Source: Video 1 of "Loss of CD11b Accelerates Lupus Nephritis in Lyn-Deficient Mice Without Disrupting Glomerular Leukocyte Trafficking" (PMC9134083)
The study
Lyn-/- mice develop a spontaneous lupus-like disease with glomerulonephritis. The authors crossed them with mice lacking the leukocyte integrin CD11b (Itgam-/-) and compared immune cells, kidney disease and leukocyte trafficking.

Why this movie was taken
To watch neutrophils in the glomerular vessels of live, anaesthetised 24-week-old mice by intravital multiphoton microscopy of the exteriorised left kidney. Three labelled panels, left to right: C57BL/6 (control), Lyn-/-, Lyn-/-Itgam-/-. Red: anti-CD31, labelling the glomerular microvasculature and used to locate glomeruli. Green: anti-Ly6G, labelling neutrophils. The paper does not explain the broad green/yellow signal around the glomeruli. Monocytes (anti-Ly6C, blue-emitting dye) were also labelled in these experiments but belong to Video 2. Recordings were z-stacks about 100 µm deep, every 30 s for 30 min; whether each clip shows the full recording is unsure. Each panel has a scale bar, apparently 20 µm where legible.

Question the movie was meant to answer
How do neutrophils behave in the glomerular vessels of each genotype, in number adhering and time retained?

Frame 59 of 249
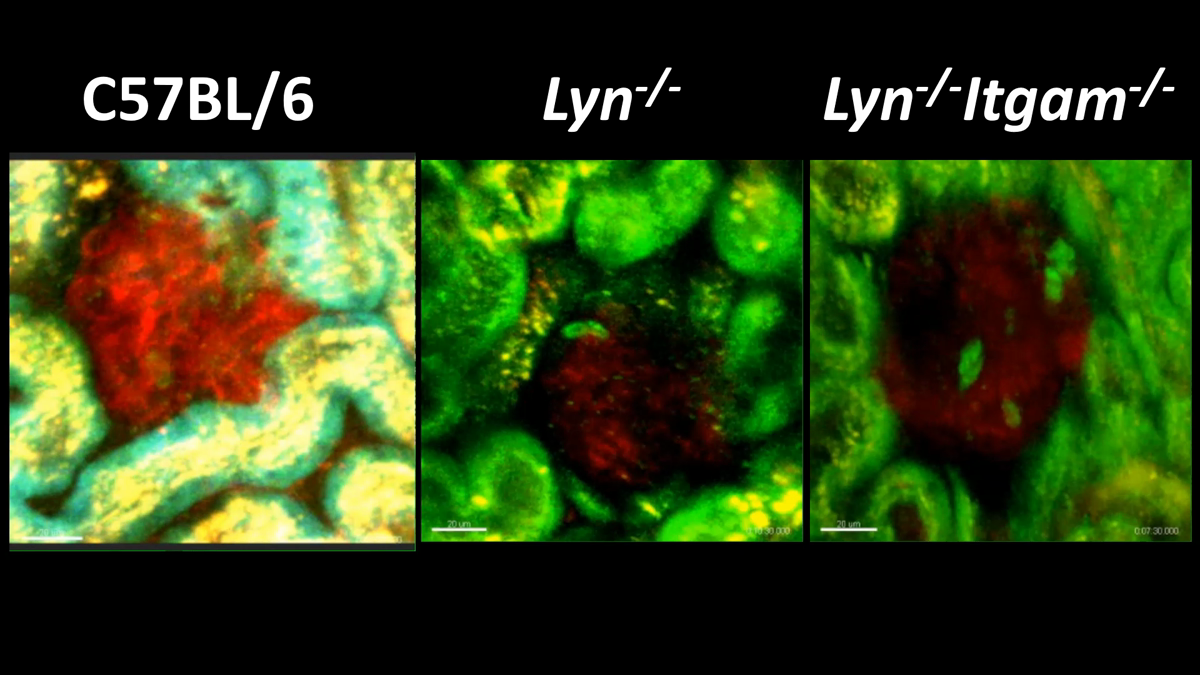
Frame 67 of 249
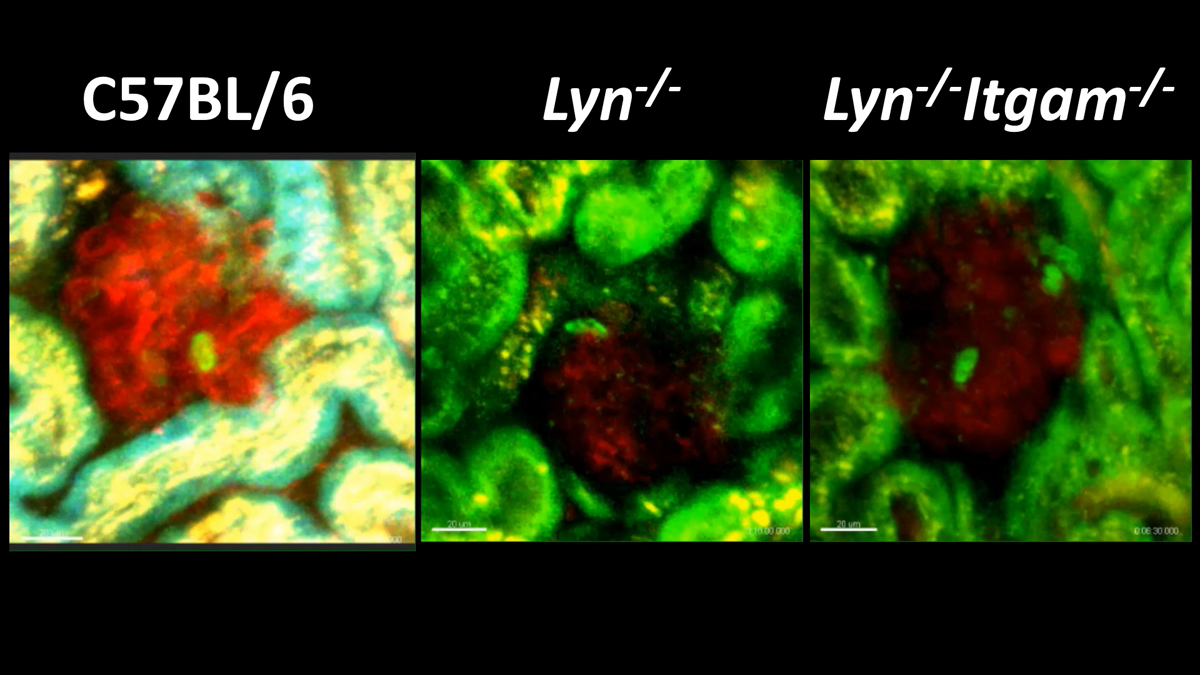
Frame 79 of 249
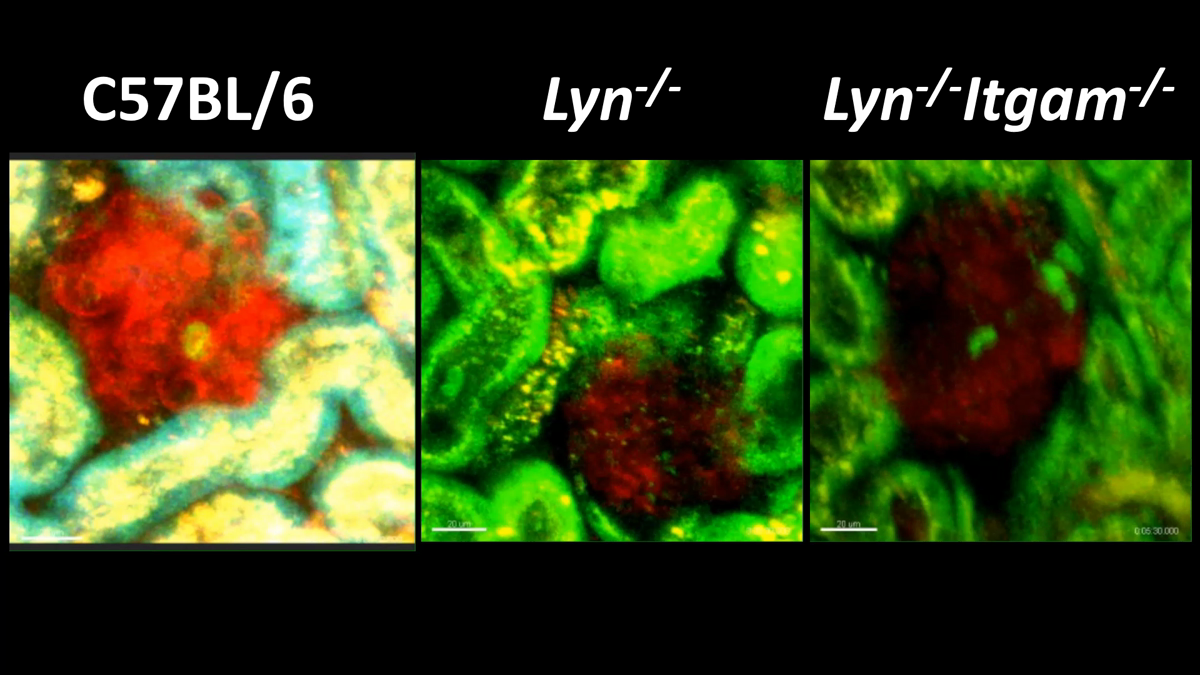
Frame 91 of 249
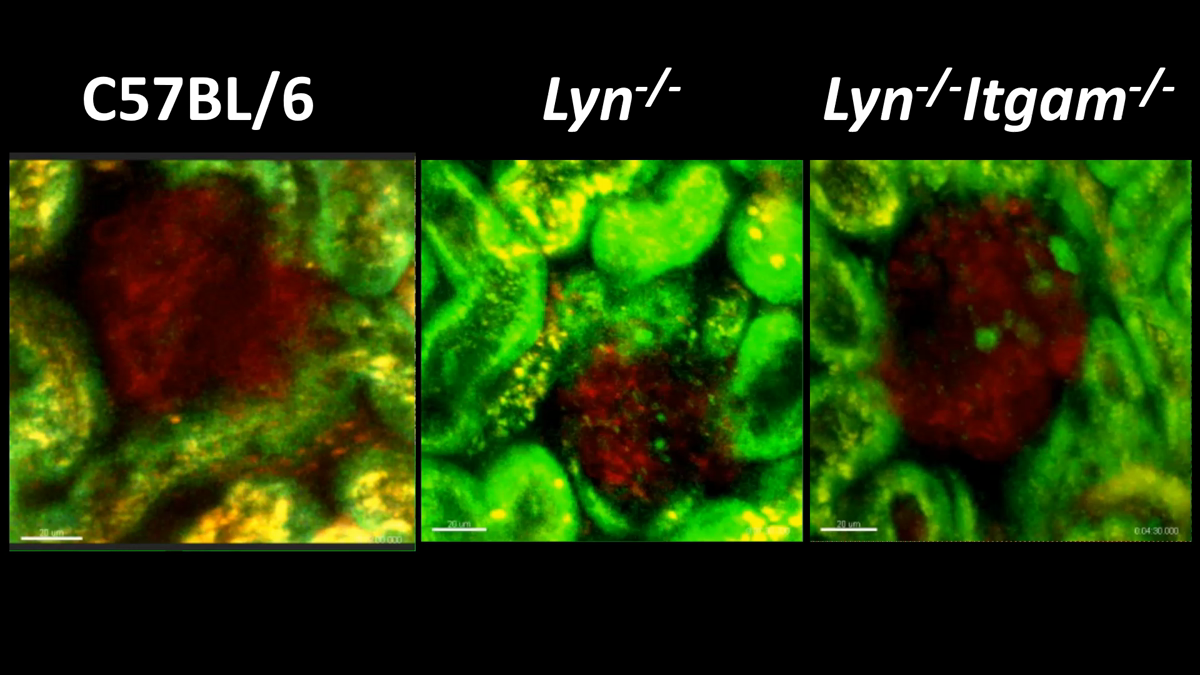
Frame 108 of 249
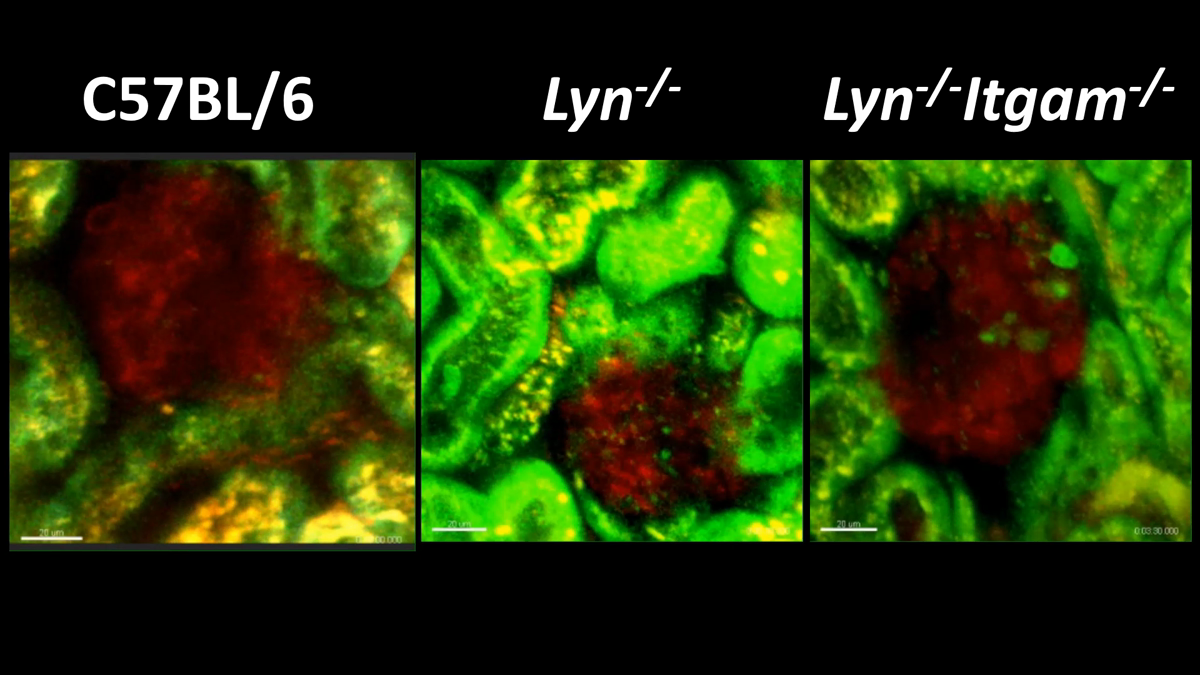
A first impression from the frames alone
Neutrophils may round up while held and stretch out just before leaving, in all three genotypes. Seen: with the images put back in probable true order, the control cell goes from round (86, 79) to oval (78), elongated (71, 67) and bean-shaped (64), and is gone by 59. The double-mutant central cell is compact and round (91, 86), two-lobed (79, 78), oval (71, 67) and spindle-shaped at 7:30 (57), and is gone at 8:00 (50). The Lyn-/- edge cell is last seen as a long crescent at 10:30 (57) and is gone at 11:00 (121). Known: polarised neutrophils elongate when they crawl or squeeze through narrow capillaries. Inference: release from the glomerulus may be an active switch from a rounded, arrested state to a stretched, migratory one that does not need CD11b, rather than passive wash-off. The panels play backwards or out of order, so a viewer would see the reverse. Only three cells are involved, and single optical slices could mimic elongation.

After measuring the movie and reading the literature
Kidney neutrophil stretches, then vanishes; release switch unproven
In live mouse kidney filters, three of three chosen white blood cells were stretched when last seen, but only one, which lacked the adhesion protein CD11b, was clearly seen to go from round to stretched, and two other, briefly seen cells vanished while compact.

The decisive tests cannot be run on these files: cell shape in 3D, blood flow, and many departures compared with cells that stay. What can be tested supports the proposed sequence clearly in one of three cells.

Neutrophils pause in glomerular capillaries and then go. The first reader proposed that, in three genotypes, they are round while held and stretch just before leaving. I rebuilt the time order, measured outlines and checked tissue registration.

The double-mutant clock counts down and then freezes; the Lyn-/- clock is scrambled. The control clock is mostly hidden. Short runs of digit fits favour backward play, the whole series slightly favours forward, and the fit failed on many known stamps. Control direction is unresolved.

The double mutant gives the clear case. Its central cell is compact for two minutes (aspect ratio 1.25-1.41), dim and merged for a while, compact again, long from 5:30 to 7:30 (1.75-2.49), and absent at 8:00 with tissue in register. Its width stays near 17-22 px while its length grows from 25-28 to 31-44 px, without clipped pixels. It jumps about 10 µm between 6:00 and 6:30. The dim interval and the jump mean that two cells could have been joined.

The others are weaker. The control cell spans 1.5-1.9, with direction uncertain and no matched round phase. The Lyn-/- edge cell is long in all six images from about 8:00 to 10:30; its earlier round images look like partial sections. All three named cells are long when last seen. But a double-mutant edge cell reaches 2.12 and falls to 1.56 at a site that stays occupied, and two of three briefly seen cells vanish while compact. Neither of two monocytes in Video 2 clearly stretches before loss.

The best explanation is ordinary crawling or squeezing in narrow capillaries, with section depth adding to the appearance. The early round images are wider than the later rod, so an end-on rod alone fits poorly. An active release switch is possible but untested. The cell lacking CD11b was also lacking Lyn, so CD11b independence is seen in that background only.

The source paper counts adhesion and dwell; Fig. 5C shows such cells in long form without shape analysis. The supplement passages and page viewed do not show this experiment. Mac-1-independent, sausage-shaped crawling in skin capillaries is the nearest opened result (PMC4192594); lung neutrophils also stop, elongate and resume (PMC13419584). What remains new is one glomerular example, not a rule.

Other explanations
1. Optical section or end-on view of a rod, about 25%. For: the display changes plane and brightness; compact images at 3:30-5:00 and control frame 100 are small or dim; area rises with AR in the double mutant. Against as the whole story: at 0:00-1:30 that cell is bright, unclipped and wider (minor axis 19-22 px, area 372-481 px) than the later rod's own width (17-20 px), so an end-on rod fits those images poorly (brightness may be display-scaled).
2. Active switch from rounded arrest to stretched release, independent of CD11b, about 8%. For: order of shapes in one double-mutant cell; a weak control trend if that panel runs backward. Against: no in-focus round phase in Lyn-/-; a long cell at a site that stays occupied; long shape lasts 2-2.5 min; two brief cells vanish compact; no Lyn-sufficient CD11b-deficient mouse in the movie.
3. Passive flow stretching and wash-off, about 5%. A cell long and nearly still for a minute speaks against it; flow was not imaged.
4. Different cells joined as one, about 2% as the main explanation for all panels, but a real risk in the double mutant at 2:30-3:30 and 6:00-6:30.
Loss from a displayed slice may be movement in depth rather than release.

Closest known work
Nearest: PMC4192594 (opened at passages): neutrophils inside skin capillaries near S. aureus beads are elongated like sausages, deformed to the capillary and crawl back and forth; anti-Mac-1 had no effect, anti-CD18 did. Same: elongated intracapillary neutrophils without need for CD11b. Differs: infected skin, no alignment to departure. Left as new: one glomerular example in a Lyn-/-Itgam-/- mouse and its order of shapes before loss.
PMC13419584 (opened at passages; preprint): lung-capillary neutrophils stop, elongate and resume; nucleated cells mainly compact and deform transiently at branch points. Same: stop-elongate-move sequence. Differs: lung, mechanosensing question.
PMC10909409 (opened at passages): glomerular neutrophils split into static and crawling with dwell times. Same: organ and method. Differs: no cell-shape passage returned, no Lyn or CD11b loss.
PMC6456621 (not opened, abstract only): LFA-1 and Mac-1 in extravasation; different step.

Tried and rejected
Reading the control clock by colour channel and glyph fitting: subsets favour backward, the whole series slightly forward, and the method failed on many known Lyn-/- stamps. One registration search gave no output. Ordering the control by image similarity: possible shuffling or loop, direction unresolved. Saturation as a cause of shape: no cell pixels at 250 or above in the double-mutant or control cell. Merged segmentations not used: Lyn-/- frame 94, double-mutant edge cell frames 100 and 112. Video 2 monocytes in order of time: Lyn-/- AR 1.54, 2.19, 1.84, 1.64, 2.02, then small and dim (1.87, 160 contrast); double mutant 1.31, 1.18, 1.69, 1.41, then gone; too few to reject a neutrophil effect. Not possible from the files: 3D segmentation, flow, many departures compared with staying cells, CD11b-deficient mice without the Lyn defect.

